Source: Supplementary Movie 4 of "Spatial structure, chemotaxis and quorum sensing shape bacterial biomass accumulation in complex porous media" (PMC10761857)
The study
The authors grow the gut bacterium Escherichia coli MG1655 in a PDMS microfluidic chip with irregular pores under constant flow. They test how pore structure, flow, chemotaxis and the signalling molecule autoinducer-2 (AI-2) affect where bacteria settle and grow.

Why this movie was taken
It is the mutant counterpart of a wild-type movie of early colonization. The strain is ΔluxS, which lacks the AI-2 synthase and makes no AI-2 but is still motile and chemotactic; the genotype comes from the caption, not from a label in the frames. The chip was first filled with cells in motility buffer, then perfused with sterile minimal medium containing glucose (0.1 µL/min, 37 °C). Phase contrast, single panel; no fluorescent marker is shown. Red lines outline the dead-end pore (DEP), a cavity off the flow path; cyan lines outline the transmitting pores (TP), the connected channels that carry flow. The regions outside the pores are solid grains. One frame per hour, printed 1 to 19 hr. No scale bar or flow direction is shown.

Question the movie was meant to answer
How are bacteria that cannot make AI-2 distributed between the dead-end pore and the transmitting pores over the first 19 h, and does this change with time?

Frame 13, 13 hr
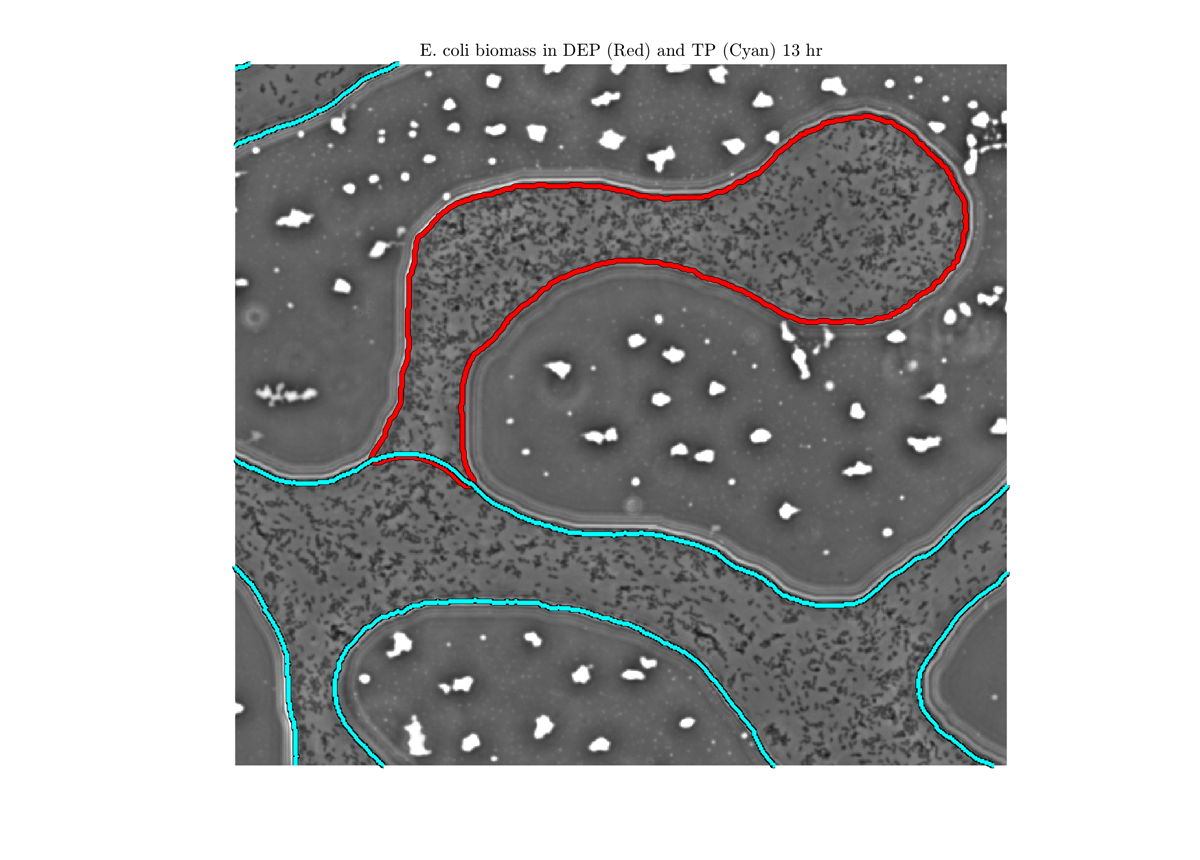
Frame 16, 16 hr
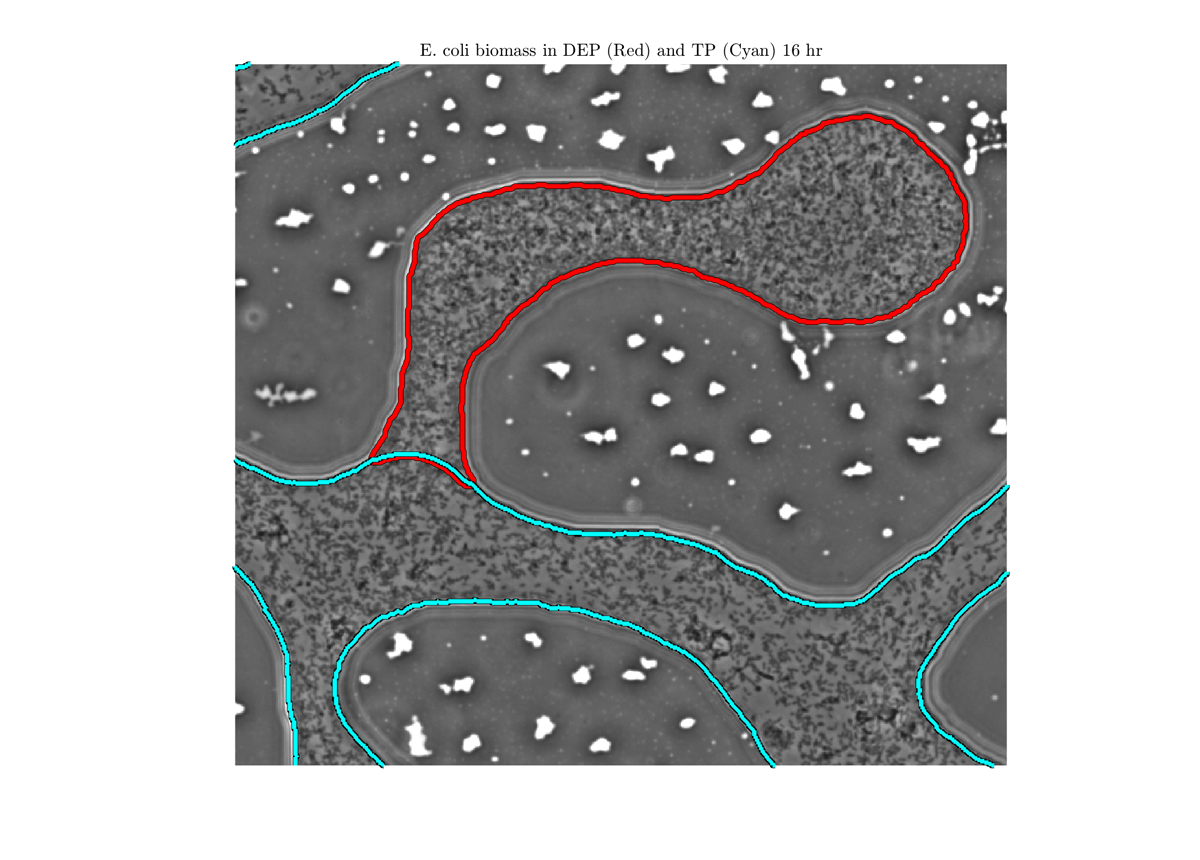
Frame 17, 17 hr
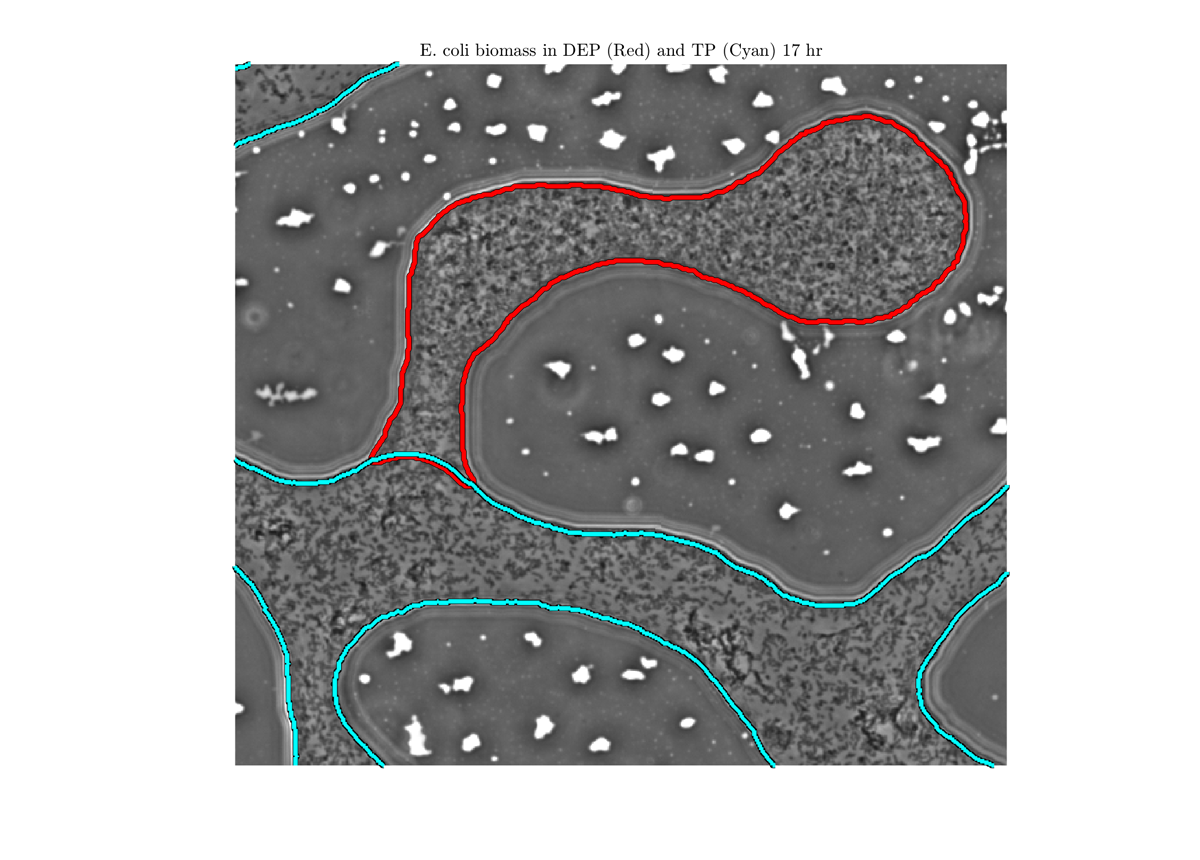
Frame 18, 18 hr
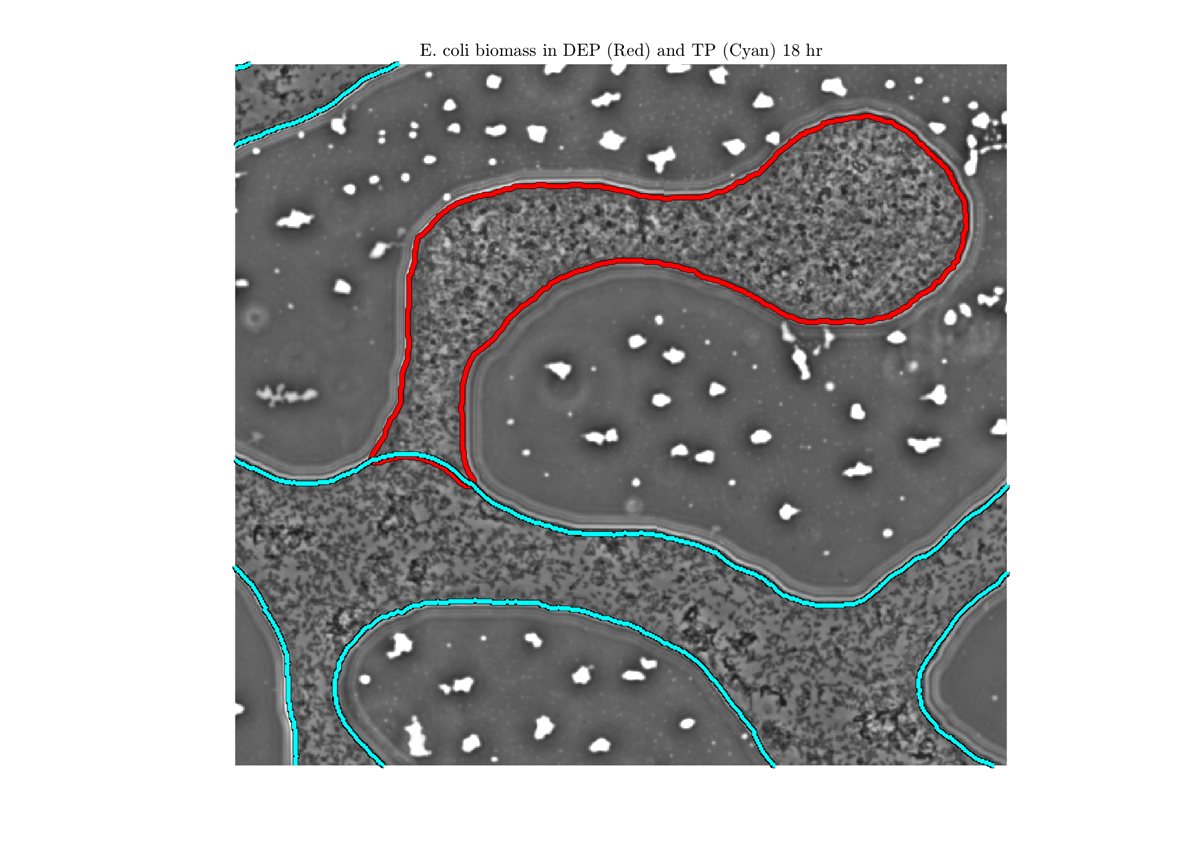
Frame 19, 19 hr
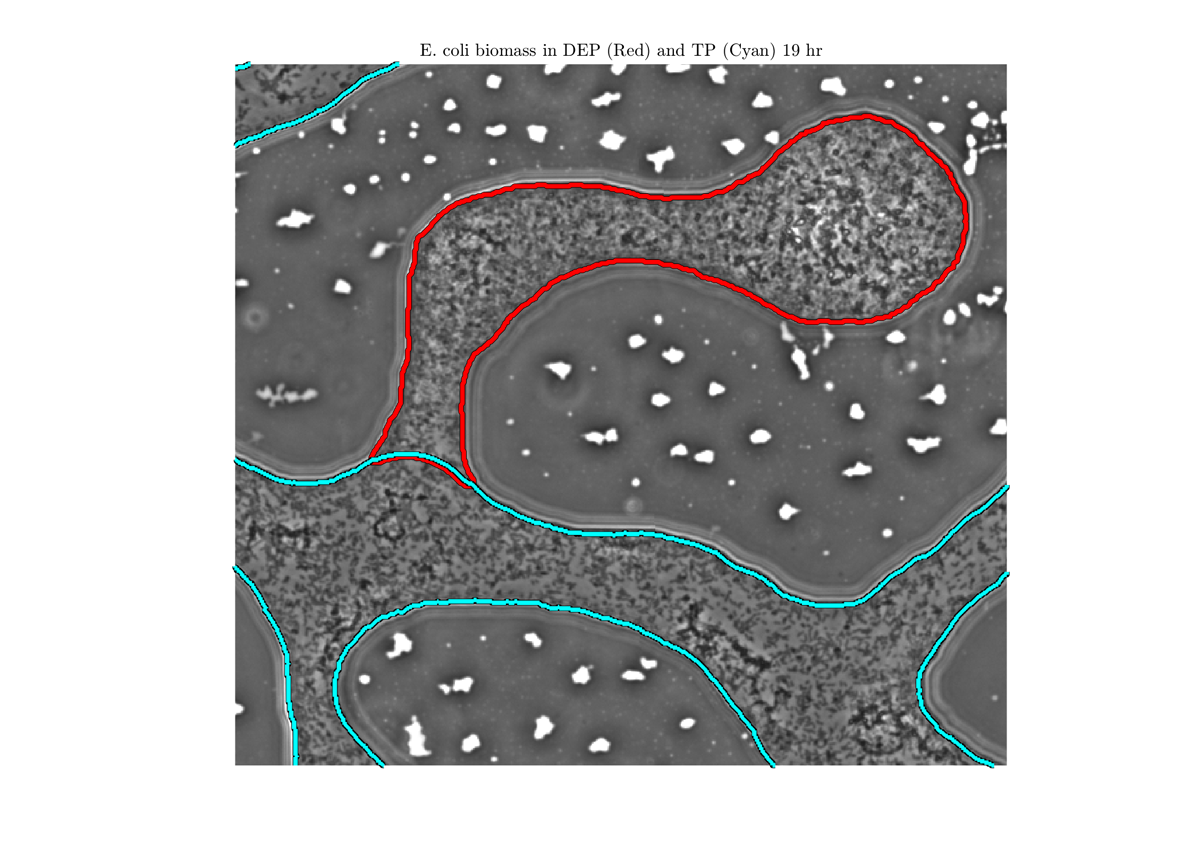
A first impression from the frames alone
Abrupt bulb-only reorganisation of the dense population within one hour. Seen: the bulb is finely mottled at 18 hr, much like the neck. By 19 hr it has coarse dark patches around bright spots, stopping near the neck-bulb junction, while the neck and bend change little. Net doubling earlier took two to three hours, so one hour of growth is unlikely to cause so large a change alone. Inference: cells in the least-flushed end may have crossed a threshold, such as oxygen or glucose running out, motility stopping, settling, or collision-driven aggregation. The strain makes no AI-2, so an AI-2 threshold made by these cells cannot be the trigger. Only one frame shows the state, and a local focus or image-tile difference is not fully excluded, although nearby bodies in the grain look unchanged.

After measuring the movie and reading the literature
One dead-end bulb briefly turns patchy first
In one dead-end pore filled with E. coli lacking the AI-2 synthase, the round inner end became brighter and patchier within one hour, ahead of the rest of that pore, which caught up over the next two hours as net growth slowed.

The tests that would settle the cause could not be run: there are no z-stacks, fast movies, oxygen data or second mutant chip. What follows is one event in one pore.

The event itself is real. Between 18 and 19 h the bulb's intensity variation rose from 25.8 to 36.3, while the other parts of the pore changed by less than 2 units. Six of 26 blocks, all in the bulb, jumped by at least 0.28 in log SD, against an earlier spread of 0.09. The change is mostly brightening with moderate coarsening; dark area did not grow. Nearby grain, debris and position stayed constant, and the edge fades rather than following a tile. The bright-field biomass movie of apparently the same pore shows a x1.65 rise at the same stamp.

It is not a general property of dead-end pores. At that hour the inner half outran the rest clearly in one of four mutant pores (+0.36; others +0.14, -0.10, -0.12). Among 168 pore-hours it is the second largest imbalance; the largest, of opposite sign, is wild type. The lead was undone over two hours.

The sudden-threshold reading is only partly supported. Whole-pore signal grew x1.37, x1.35 and x1.16, so the total did not jump, and growth then slowed as the paper plots near 20 h. I favour a crowded suspension reaching a clustered, brighter state first in this bulb, perhaps with cells shifting into it. Only appearance is seen; packing, clustering and movement are inferred. Against this, the texture jump is sharper than the preceding growth would predict.

A starved, motionless core is known in confined E. coli. But the inner half still lost its pattern each hour at 19-21 h (r 0.07-0.16), becoming static (r 0.93) only by 28 h. That disfavours arrest at 19 h without excluding it, since growth can also reshuffle cells.

Wild type gives a weak control. No wild-type pore stood out at 19 h, but its signal was lower. Its phase movie repeats frames: images stamped 18 and 19 h are identical to those stamped 15 and 16 h. All four mutant pores later became static and none of four wild-type pores did by 32 h, but this is one chip each and wild type was still growing.

The source paper shows the slowing and the sessile colonies, not this step; its phase images stop at 12 h. Density-driven arrest, anoxic cores and high-density aggregation are established. This is a modest, unreplicated case of a known kind.

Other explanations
1. Cells moved into the bulb by taxis or collective swimming (about 20 %). For: bulb x1.65 while bend and neck rose only x1.07 and x1.08, after x1.43 and x1.30 the hour before, with total on trend; excess then reversed. Against: 3 of 4 pores not beyond 2 SD; needs signal proportional to biomass at high density, untested.
2. Oxygen- or glucose-starved immotile core (about 18 %). For: core-centred; WT oxygen map at 50 h is lowest deep in such pores (Fig. 5f); confined E. coli form anoxic cores (PMC12541401). Against: background-subtracted hour-to-hour r in the inner half was 0.11, 0.07, 0.16 at 19-21 h and rose to 0.93 only at 28 h; the measure does detect a static state. One hour of growth or diffusion could still reshuffle immotile cells.
3. Ag43-type aggregation (about 12 %). For: at very high density it does not need AI-2 chemotaxis (PMC5056481). Against: no adhesion data; no stable clumps at 19-21 h.
4. Focus, tile, exposure or frame artefact (about 5 %). Against: unchanged grain and debris, curved fading edge, same-stamp step in bright field, bright state persists.

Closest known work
Nearest: PMC12541401 (opened, passages). Dense motile E. coli in droplets split into a concentrated immotile anoxic core and a motile shell. Same: confinement and a core-centred dense state. Differs: millimetre droplets, set density, oxygen and motion measured. Left as new here: only a brief lead of the inner end of one growing dead-end pore, without oxygen data and with pattern memory not showing arrest.
PMC11238424 (opened, passages): growing motile E. coli become glassy with density; quasi-2D, uniformly fed, fast imaging.
PMC5056481 (opened, passages): Ag43- and motility-dependent aggregation, enhanced by AI-2 chemotaxis; well-mixed cultures.
PMC10761857 (source, opened): slowing near 20 h and sessile colonies, not the step.
PMC6877613 (search abstract only, not opened): collective motion at high density.

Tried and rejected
Tile, focus, drift, exposure: not supported. Duplicate main frames: none. Reversion to the earlier dim state: bulb signal 56, 60, 61, 57 at 19-22 h, so no. Arrest at 19 h: not supported. General inner-end effect: rejected, 1 of 4 pores. Simple mouth-inward settling: in L the middle bin settles last (26 h) after the end (24 h), T and R have no order; higher memory in the mouth half at 20 and 21 h is also found in 4 of 4 WT pores, so it is not strain-specific. Steps of about x1.5 also occur in other bins: V bin 1 x1.52 at 17 h, T bin 1 x1.54 at 18 h, WT L bin 3 x1.52 at 30 h; the L-bulb bin at x1.66 is the largest of 40 bin maxima, chosen after the fact. Literature searches found no report of the step, which is weak evidence of absence.

